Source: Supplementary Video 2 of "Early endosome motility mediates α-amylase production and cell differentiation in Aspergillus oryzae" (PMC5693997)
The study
The authors label early endosomes, organelles of the endocytic pathway, in living A. oryzae hyphae, and test what these organelles do in the cell and whether their behaviour depends on the cytoskeleton.

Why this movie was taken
It is the solvent control of a drug experiment. Cells were given DMSO alone; parallel cells received nocodazole (blocks microtubule polymerisation) or latrunculin B (blocks actin polymerisation), both dissolved in DMSO. The paper's inhibitor movies were taken about 30 min after treatment. The hypha expresses EGFP fused to the N-terminus of AoRab5, the A. oryzae Rab5 small GTPase, used as the early endosome marker; it is shown as white on black. Single panel, one fluorescence channel, confocal microscope. There are 77 frames; the printed clock runs from 0 to 10.07 s, so about 0.13 s per frame. Scale bar 5 µm. The paper does not say which end of the hypha is the tip.

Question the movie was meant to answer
How do EGFP-AoRab5-labelled structures behave over time in a hypha exposed to the solvent alone?

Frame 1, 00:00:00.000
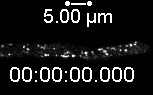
This hypha carries a large population of early endosomes, the compartments that receive membrane and cargo taken up by endocytosis and sort it for recycling or for delivery to the vacuole. EGFP-AoRab5 marks them because active, GTP-bound Rab5 anchors in their membrane, where it recruits tethering and fusion factors. Inactive Rab5 is extracted into the cytosol, which probably contributes to the faint haze between the puncta.

In other filamentous fungi, such as *Aspergillus nidulans* and *Ustilago maydis*, kinesin-3 and dynein carry early endosomes in opposite directions along microtubules at a few µm per second, while actin serves mainly endocytic uptake near the tip. The drug experiment asks which cytoskeleton *A. oryzae* endosomes depend on, and this DMSO-only cell sets the baseline, with both polymers expected to be intact.

At time zero, dozens of discrete puncta are spread along the roughly 3 µm-wide hypha, many of them near its edges, with none of the diffuse signal that would suggest Rab5 had left its membranes. The tapering end, perhaps the tip, holds mostly dim signal at its extremity. Some bright bodies are elongated or touching, and could be clusters, tubules or endosomes that moved during the scan. One frame cannot show motility.

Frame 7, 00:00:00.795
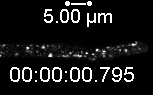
The early endosomes are moving individually, each at its own pace and already in both directions. On the upper edge of the half of the hypha far from the taper (the distal half), one runs about 1.5 µm away from the tapering end at just over 2 µm/s. On the opposite edge, a bright one advances about 0.8 µm toward the taper while a dimmer one comes the other way, until they form one compact body. A bright one near the tapering end shifts that way to meet a neighbour, while another nearby hardly moves. Since the hypha's outline is also fixed, stage drift or bulk cytoplasmic streaming cannot explain the movement. A straight micrometre and a half is more than free diffusion would readily give a vesicle in this time, so motors on microtubules are probably pulling, though this control alone cannot identify the track.

Near the bend, several puncta line up into a connected-looking chain by about 0.5 s, then separate into one compact body, displaced slightly away from the taper, and a looser group. That suggests the elongated bodies noted at time zero include transient clusters; sharing a track or brief tethering is possible, but fusion or fission is not resolved.

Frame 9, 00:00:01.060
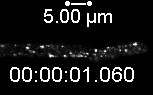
Opposite runs now share the same short stretch of hypha around the bend. Just past the bend, one endosome near the edge moves about 0.6 µm away from the tapering end in 0.27 s (roughly 2 µm/s), while another, just behind the bend, dims and moves about 0.4 µm the other way. Several neighbours toward the taper stay put, so each endosome is driven independently. Opposite runs at such speeds fit kinesin-3 and dynein sharing microtubules, as in other filamentous fungi (PMC4148197), but the motors are unseen here.

The large endosome at the edge in the distal half, probably the one that advanced earlier, has almost stopped, and signal now extends from it toward the taper. Runs therefore seem to alternate with pauses; that extension could be a tubule or a passing endosome.

Near the tapering end, the bright endosome and its neighbour now appear as one compact body. They may have fused, a process Rab5 promotes, or may simply overlap.

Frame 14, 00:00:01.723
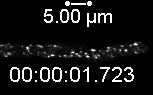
Early endosomes are now making longer runs, and some start after a pause. In the distal half, one at the upper edge sits nearly still, then runs about 1.4 µm toward the taper in roughly 0.5 s. On the opposite edge, an endosome enters from beyond the field toward the taper at about 3 µm/s and closes to within 1 µm of one coming the other way, which slows almost to a halt as the gap narrows. Whether they share a track, and so block one another, or pause independently is not visible.

The large edge endosome and its extension have resolved into two puncta nearly 1 µm apart. That could be fission, or two endosomes separating after overlap. Past the bend, an endosome creeps about 0.7 µm away from the taper and looks stretched along the hypha, perhaps under motor pull, while dim signal beside it sharpens into puncta, probably entering the focal plane.

Nearer the taper, the compact body and several neighbours stay put, so active and paused endosomes coexist.

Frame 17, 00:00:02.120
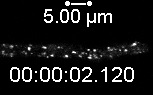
Early endosomes now part, gather and turn within fractions of a second. On the upper edge of the distal half, a bright one that had drifted about 1 µm away from the taper has reversed and runs toward it at about 2 µm/s. It dimmed and stretched while turning, so two endosomes parting is possible, but one changing direction is simplest. Another ahead of it advances quickly, then halts.

At the bend, the one that looked stretched along the hypha resolves into two: one stays while the other leaves, away from the taper, at about 2 µm/s, opening a gap of over 1 µm. My earlier reading of one body under motor pull is therefore less secure. Motor pull on a tubule could have split it, but two overlapping endosomes would look the same.

At the lower edge of the distal half, an endosome runs toward the taper at about 4 µm/s and reaches one that is barely moving; they end as one bright, compact body. Rab5-driven tethering or fusion could do this, as could overlap. Two bright endosomes nearer the taper remain still, so pausing and turning seem set endosome by endosome, probably by changing motor engagement.

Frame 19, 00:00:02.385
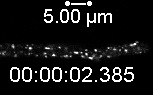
Early endosomes keep running both ways, and some of the close contacts prove short-lived. At the lower edge of the distal half, the bright body left by the recent meeting spreads and resolves into dimmer puncta, the leading one about 1 µm toward the taper. Overlap or brief tethering therefore fits better than stable fusion, which I had left open. The compact body near the tapering end also lengthens along the edge, so fusion is less secure there too, although a tubule drawn from a single endosome would look alike.

At the bend, one endosome travels away from the taper at about 3 µm/s, brightening, probably as it enters the focal plane. Just behind the bend another moves toward the taper at about 2 µm/s, and the upper-edge runner holds about 2.5 µm/s. Two bright endosomes nearer the taper stay parked. This mix suggests motors working endosome by endosome, with traffic itself bringing endosomes together and apart.

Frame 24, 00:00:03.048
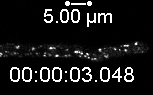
The body near the tapering end, which I had considered a possible fusion product, now pulls apart. One endosome moves about 1.3 µm away from the taper at roughly 2 µm/s, while its partner holds position or edges the other way, leaving a gap of about 2 µm. Two overlapping or tethered endosomes parting explains this more simply than stable fusion, though fission of one body remains possible; the departing part stays elongated.

Just past the bend, two endosomes converge on the lower edge: one runs toward the taper at about 2 µm/s while the other drifts about 0.5 µm the opposite way, until they touch.

In the distal half, several bright endosomes advance 0.7–1 µm toward the taper, one only after pausing about 0.3 s and another slowing to a halt. Local cytoplasmic flow might contribute to this shared direction, but the separate starts and stops, opposite runs and a still-parked endosome near the taper favour individual motor control, probably on intact microtubules.

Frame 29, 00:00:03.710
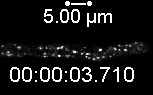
The early endosomes keep parting along separate paths. Past the bend, the two that had just met on the lower edge separate within about 0.4 s: one drifts about 0.7 µm away from the taper, another runs toward it at about 3 µm/s, and a dimmer one moves ahead of that. Such brief contact argues against lasting fusion, as with earlier meetings.

Near the taper, the elongated departing body resolves into about three puncta. The one farthest from the taper moves on at about 2 µm/s, slowing, while the one nearest edges back toward the taper, so it was probably a cluster, although a fragmenting tubule is possible. The partner left behind dims in place, probably leaving the focal plane.

On the upper edge of the distal half, two endosomes advance about 1.7 µm at roughly 2.5 µm/s, keeping nearly constant spacing, and a third follows at similar speed. They could share a microtubule and motor type, or be hitched together. Bright endosomes past the bend and nearer the taper stay parked, arguing against bulk flow.

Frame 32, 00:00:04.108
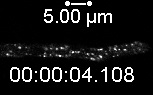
Early endosomes that were close together now begin to separate. Just past the bend, a bright body on the inner side stretches and starts to resolve into two puncta, the brighter shifted slightly toward the taper and the dimmer away from it; oppositely directed motors on two endosomes would do this, though a pulled tubule is possible. The closely spaced upper-edge pair in the distal half also becomes a string of puncta, the foremost advancing about 1 µm and one near the trailing position barely moving, so the hitching I suggested looks less likely, though identities are uncertain.

Other endosomes converge. On the lower edge past the bend, two approach from opposite sides, closing a gap of about 1.2 µm within 0.3 s to form one bright elongated body. Its tilt then reverses, which fits endosomes slipping past each other, but docking remains possible.

Farther along that edge, two dimmer endosomes run toward the taper, while one at the bend goes the opposite way at about 2 µm/s. The parked endosome past the bend gains a dimmer lobe away from the taper, either a tubule or a newly arrived neighbour.

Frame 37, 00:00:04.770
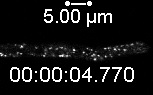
Early endosomes just past the bend pass one another in opposite directions. The bright body near the lower edge, probably the one whose tilt reversed earlier, opens into two: one moves about 1.1 µm toward the taper, and the other runs away from it at roughly 2.5 µm/s. The second meets a dimmer oncoming endosome, overlaps it briefly as one bright body around 4.5 s, then reappears beyond it. Each keeps its direction, so docking now looks less likely than slipping past, though identities are uncertain during overlap.

On the inner side, the elongated body also divides into outward-moving groups, leaving a gap of about 3 µm. Its taper-bound pair stays about 0.8 µm apart, perhaps on one track or linked.

At the bend, two endosomes 1.2 µm apart gather into one compact body that drifts slightly away from the taper; fusion or overlap could explain this. Two bright endosomes nearer the taper remain parked, again arguing against bulk flow and for motors working endosome by endosome.

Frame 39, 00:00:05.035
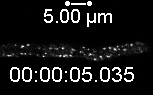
The early endosomes keep opposing traffic going around the bend, and one suspected link weakens. Of the two groups that left the inner side, the pair heading away from the taper holds a steady run at about 3 µm/s. The taper-bound pair has slowed: its leader creeps on while its trailing member stalls, widening their gap from about 0.8 to 1.2 µm, so independent motors look likelier than the linkage I suggested.

At the bend, the outgoing endosome from the recent crossing moves about 0.8 µm farther from the taper, briefly resolved from a close companion. The compact body just behind the bend shifts only about 0.4 µm the same way, so whether it is fused or overlapping stays open. On the lower edge past the bend, two endosomes converge from 1.3 µm apart into one elongated body, a new contact whose outcome is open.

In the distal half, a lower-edge pair runs toward the taper at about 3 µm/s with nearly constant spacing, and an upper-edge endosome leaves an almost stationary neighbour. Bright endosomes nearer the taper remain parked, again arguing against bulk flow.

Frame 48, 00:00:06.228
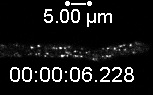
Several early endosomes now reverse course. On the inner side past the bend, the leader of the former pair creeps about 0.4 µm toward the taper until it nears a parked bright neighbour, then backs away about 0.8 µm. Its stalled companion also backs off, about 1 µm, dims, then returns most of that distance. On the lower edge, the body formed by the recent meeting moves about 0.7 µm away from the taper, pauses, then shifts back about 0.5 µm and resolves into two puncta, so this contact too looks more like overlap or brief tethering than stable fusion. If identities hold, such turns need a switch on single endosomes. In *A. nidulans* both motors ride the cargo together; in *U. maydis*, dynein binding turns endosomes round, or kinesin-3 hops to an antiparallel microtubule (PMC4148197).

On the upper edge of the distal half, two bright endosomes run over 2 µm toward the taper at a steady 2 µm/s or slightly less. Several endosomes nearer the taper stay parked. Puncta now occupy the formerly sparse stretch just behind the bend, while the bend itself holds fewer bright ones, so traffic continually redistributes the population.

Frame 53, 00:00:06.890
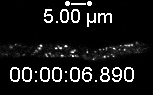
An early endosome now sets out from near the tapering end. About 3 µm short of the extremity, dim signal on the upper edge sharpens into a bright punctum, which stretches and separates: a dim part stays, while the other runs away from the taper at about 2 µm/s and joins a short row of nearly stationary endosomes. It probably entered the focal plane there, so its starting point is unknown. In *A. nidulans* and *U. maydis*, dynein collects endosomes mainly at microtubule plus ends near the tip, but also farther back (PMC4148197); here neither polarity nor motor is visible.

In the distal half, the upper-edge pair that had run together loses its spacing. The leader slows while the follower, at about 2.5 µm/s, closes most of the 1.6 µm gap. Dim puncta behind them line up obliquely across the hypha, perhaps along a crossing microtubule.

On the inner side past the bend, two endosomes converge into one elongated body, then separate within about 0.3 s, another transient contact. Two bright neighbours toward the taper stay parked throughout.

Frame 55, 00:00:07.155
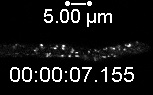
Early endosomes now pass through one another just behind the bend. On the lower edge, two that converged from opposite sides into a bright body reappear as two puncta, each running about 0.75 µm in 0.27 s (nearly 3 µm/s), one toward the taper and one away. Each leaves at about the speed and in the direction of an endosome that had entered, so a crossing of separately driven endosomes is likelier than one body splitting. Beside it, an elongated body also sends one endosome toward the taper at a similar speed, while the rest barely moves; a tubule split by opposing pull is possible there.

On the inner side past the bend, two endosomes meet as one elongated body and reappear 0.6 µm apart, having either crossed or backed off.

Near the taper, the upper-edge row that received the outgoing endosome gathers into one compact, brighter body, so these endosomes are not all stationary; clustering, overlap or fusion could explain it. In the distal half, the oblique row loses its bright middle member, which probably merged with or slipped behind the nearly stationary leader, or left focus.

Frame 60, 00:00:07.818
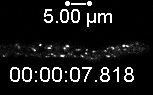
A long-running early endosome now reaches a parked neighbour. The outgoing member of the pair that crossed behind the bend keeps nearly 3 µm/s away from the taper for another 1.5 µm, then meets a stationary endosome on the lower edge, where they form one brighter body; docking, fusion or overlap could explain this. Its taper-bound counterpart slows to about 1.5–2 µm/s, probably reflecting separate motor control.

On the upper edge behind the bend, a bright endosome that had been moving away from the taper halts, then from about 7.4 s runs about 1 µm back toward it at 2.5–3 µm/s, leaving a dimmer endosome behind. This is a clear turn by what looks like a single endosome. A bright neighbour runs steadily the other way at about 2 µm/s, and the leader of the earlier upper-edge pair stays parked. Such opposition argues against flow.

Near the taper, the compact body stretches and resolves into two endosomes about 0.8 µm apart that drift away together, so clustering or overlap now fits better than stable fusion. On the lower edge past the bend, several puncta gather into one bright body, whose fate is open.

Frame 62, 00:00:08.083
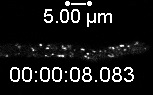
Early endosomes at the bend keep driving past or toward each other on opposing runs. On the lower edge, one advances toward the taper at about 3 µm/s while another comes away from it at a similar speed, closing a gap of about 2 µm to under 1 µm. Above them, a third heads toward the taper at about 4 µm/s and sharpens. Opposite motors on microtubules remain the likely cause.

The brighter body on the lower edge of the distal half, which I thought might be docking or fusion, resolves into two puncta about 0.8 µm apart. The new one lies on the side away from the taper, so the long-running endosome has probably passed its parked neighbour, and a dim one from behind runs up to meet it at about 3 µm/s. The upper-edge pair near the taper, which I said drifted away together, now parts, its gap roughly doubling.

On the lower edge past the bend, the gathered body spreads into a dimmer, curved arc over 1 µm long, either a tubule or several endosomes lined up. At the very end of the taper, a faint punctum appears within 1 µm of the extremity, an endosome arriving or entering focus. Others, including one on the distal upper edge, stay parked.

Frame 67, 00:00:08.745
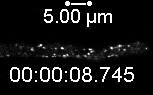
The early endosome clusters keep assembling and dispersing within half a second. On the lower edge past the bend, the curved arc resolves into two puncta, which gather into one compact body by about 8.5 s and then spread into a row nearly 2 µm long. Several endosomes sliding past or loosely tethered explains this better than the single tubule I had left open, though a reshaping tubule is not excluded.

At the tapering extremity, the faint punctum sharpens and lingers about half a micrometre from the end for over half a second. So the outermost cytoplasm does receive early endosomes, even though it usually holds only dim signal.

At the bend, the endosome heading toward the taper keeps about 2.5 µm/s while another approaches at roughly 2 µm/s, until they nearly touch. Below them, one leaves the lower-edge group, running away from the taper at 4–5 µm/s. On the distal upper edge, an endosome also runs away from the taper at nearly 3 µm/s, until it meets the parked one. Signal then appears on both sides, so whether it passed or backed off is unclear. Two endosomes nearer the taper stay parked, again favouring individual motor control over flow.

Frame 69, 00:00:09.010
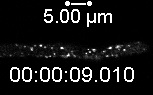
The two early endosomes that nearly touched at the bend now pass each other. The taper-bound one continues about 0.8 µm at roughly 3 µm/s, while the other shifts about 0.4 µm away from the taper and then stalls. Beside them, a second endosome heads away at about 2 µm/s and a dimmer one follows toward the taper at over 3 µm/s. Crossing with little delay fits opposing motors on separate microtubules or different sides of one, though neither is visible.

At the tapering extremity, the punctum that had lingered there shifts about 0.5 µm back from the end at roughly 2 µm/s and dims, so it either starts a return run or leaves the focal plane.

Past the bend, the lower-edge row opens into three puncta, as the trailing one moves about 0.4 µm away from the taper and its neighbours barely move. This further favours a loose cluster over the single tubule. On the opposite edge, several endosomes creep the same way at 1–1.5 µm/s; local flow could contribute, but two nearby endosomes stay fixed. A faint endosome in the distal half runs at about 3 µm/s away from the taper, passing between parked ones.

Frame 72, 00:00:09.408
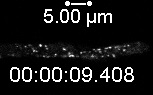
Two early endosomes now run in tandem past the bend, along the inner edge: both travel toward the taper at about 3 µm/s, covering some 1.2 µm and keeping roughly 1.2 µm apart. Just beneath, another elongates and moves about 0.9 µm the other way, drawing almost level with the pair's leader without visibly slowing it. Opposing lanes so close together fit motors on separate microtubules; the steady spacing could mean a shared track, although earlier pairs lost theirs.

Farther toward the taper, the bright elongated body on that edge opens into two puncta about 0.9 µm apart, one staying while the other moves away from the taper. A lower-edge body divides similarly, its outgoing part reaching 2–3 µm/s, while two neighbours converge into one elongated body. Separating clusters explain both partings, though fission is possible.

At the bend, one endosome continues away from the taper at about 3 µm/s. Several parked endosomes again argue against bulk flow.

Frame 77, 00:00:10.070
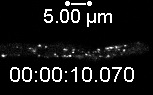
Early endosomes keep up two-way traffic to the end of the recording. At the bend, the outgoing endosome continues away from the taper for another 1.7 µm at 2.5–3 µm/s, while on the lower edge past the bend another takes the same direction steadily at about 2 µm/s. In opposition, a bright endosome enters the field along the distal lower edge and heads toward the taper at about 2 µm/s. On the inner edge past the bend, another hesitates, then runs about 1 µm toward a parked endosome, closing their gap from about 2 to 0.8 µm, perhaps queuing or about to pass.

Bright endosomes on the distal upper edge and near the taper remain parked. Ten seconds in solvent thus show EGFP-AoRab5 staying punctate and endosomes running, pausing and meeting briefly, with no obvious slowing. This baseline fits microtubule motors, but only the drug-treated cells can test whether microtubules or actin are required.

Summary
Early endosomes sort cargo taken up by endocytosis, and EGFP-AoRab5 on their membranes makes them visible here. From 0 to 10.07 s the marker stays punctate, so the endosomes keep their Rab5 identity while their arrangement changes continually. Individual endosomes run at about 2–4 µm/s in both directions along a fixed hypha, with opposite runs already within the first 0.8 s. Others pause and restart (1.3 s) or reverse, from about 1.6 s and again around 5–6.2 and 7.4 s. Many meet, overlap briefly and part: at 2.4, 3.0, 4.5, 6.9, 8.1 and 9.0 s, bodies that might have fused or docked resolved into separate puncta or passed. One endosome set out about 3 µm short of the tapering end around 6.5 s, and another visited its extremity at about 8–9 s. Parked neighbours and opposing runs argue against bulk flow. In other filamentous fungi, kinesin-3 and dynein move early endosomes along microtubules (PMC4148197); the same system probably works here, spreading membrane and cargo along the cell, but tracks and motors are unseen.

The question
In solvent alone, EGFP-AoRab5 structures remain discrete and move bidirectionally, with fast runs, pauses, turns and brief contacts. The image pattern loses similarity equally fast in the first, middle and last thirds, so motility does not slow over 10 s. The movie answers this descriptive question clearly for one hypha: frames up to 1.06 s show opposite runs, 4.1–5.0 s, 6.5–7.4 s and 8.7–9.4 s show passing, and 9.4–10.07 s shows motility persisting. It answers only partly whether contacts are fusion, because crowding and a single focal plane blur identities. It cannot show that DMSO has no effect, since there is no untreated cell here, nor which cytoskeleton is needed. In the companion nocodazole movie most puncta hold position (correlation after about 1 s is 0.94, against 0.38 here), which points to microtubules; actin needs the latrunculin B cells. Tip-directed or tip-derived transport also remains uncertain, because polarity is unknown.

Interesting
Parked endosomes persist amid traffic. A punctum near the taper occupies almost the same place in the frames from 0 to 10.07 s, dimming at times. It could be tethered, docked to another organelle or lacking active motors. I am fairly confident of the position, less of its identity. Single-endosome photoactivation, with motor or organelle co-labelling, would test this.

Bright endosomes come and go near the tapering extremity. The outermost bright punctum lies about 3 µm from the end at first and about 5 µm at 10.07 s, yet from 8.1 to 9.0 s one sits within about 1 µm of the end before moving back and fading. This could mean rare visits with quick return, or focus change; the visit is clear, the net thinning is of low confidence. Longer volumetric imaging with a tip marker, and dynein inhibition, would help.

Many puncta lie along both edges of the hypha. Cortical microtubules could guide them, or central nuclei and vacuoles could exclude them. The pattern is moderately clear, the cause a guess. Co-imaging tubulin, nuclei and vacuoles in three dimensions would distinguish these.

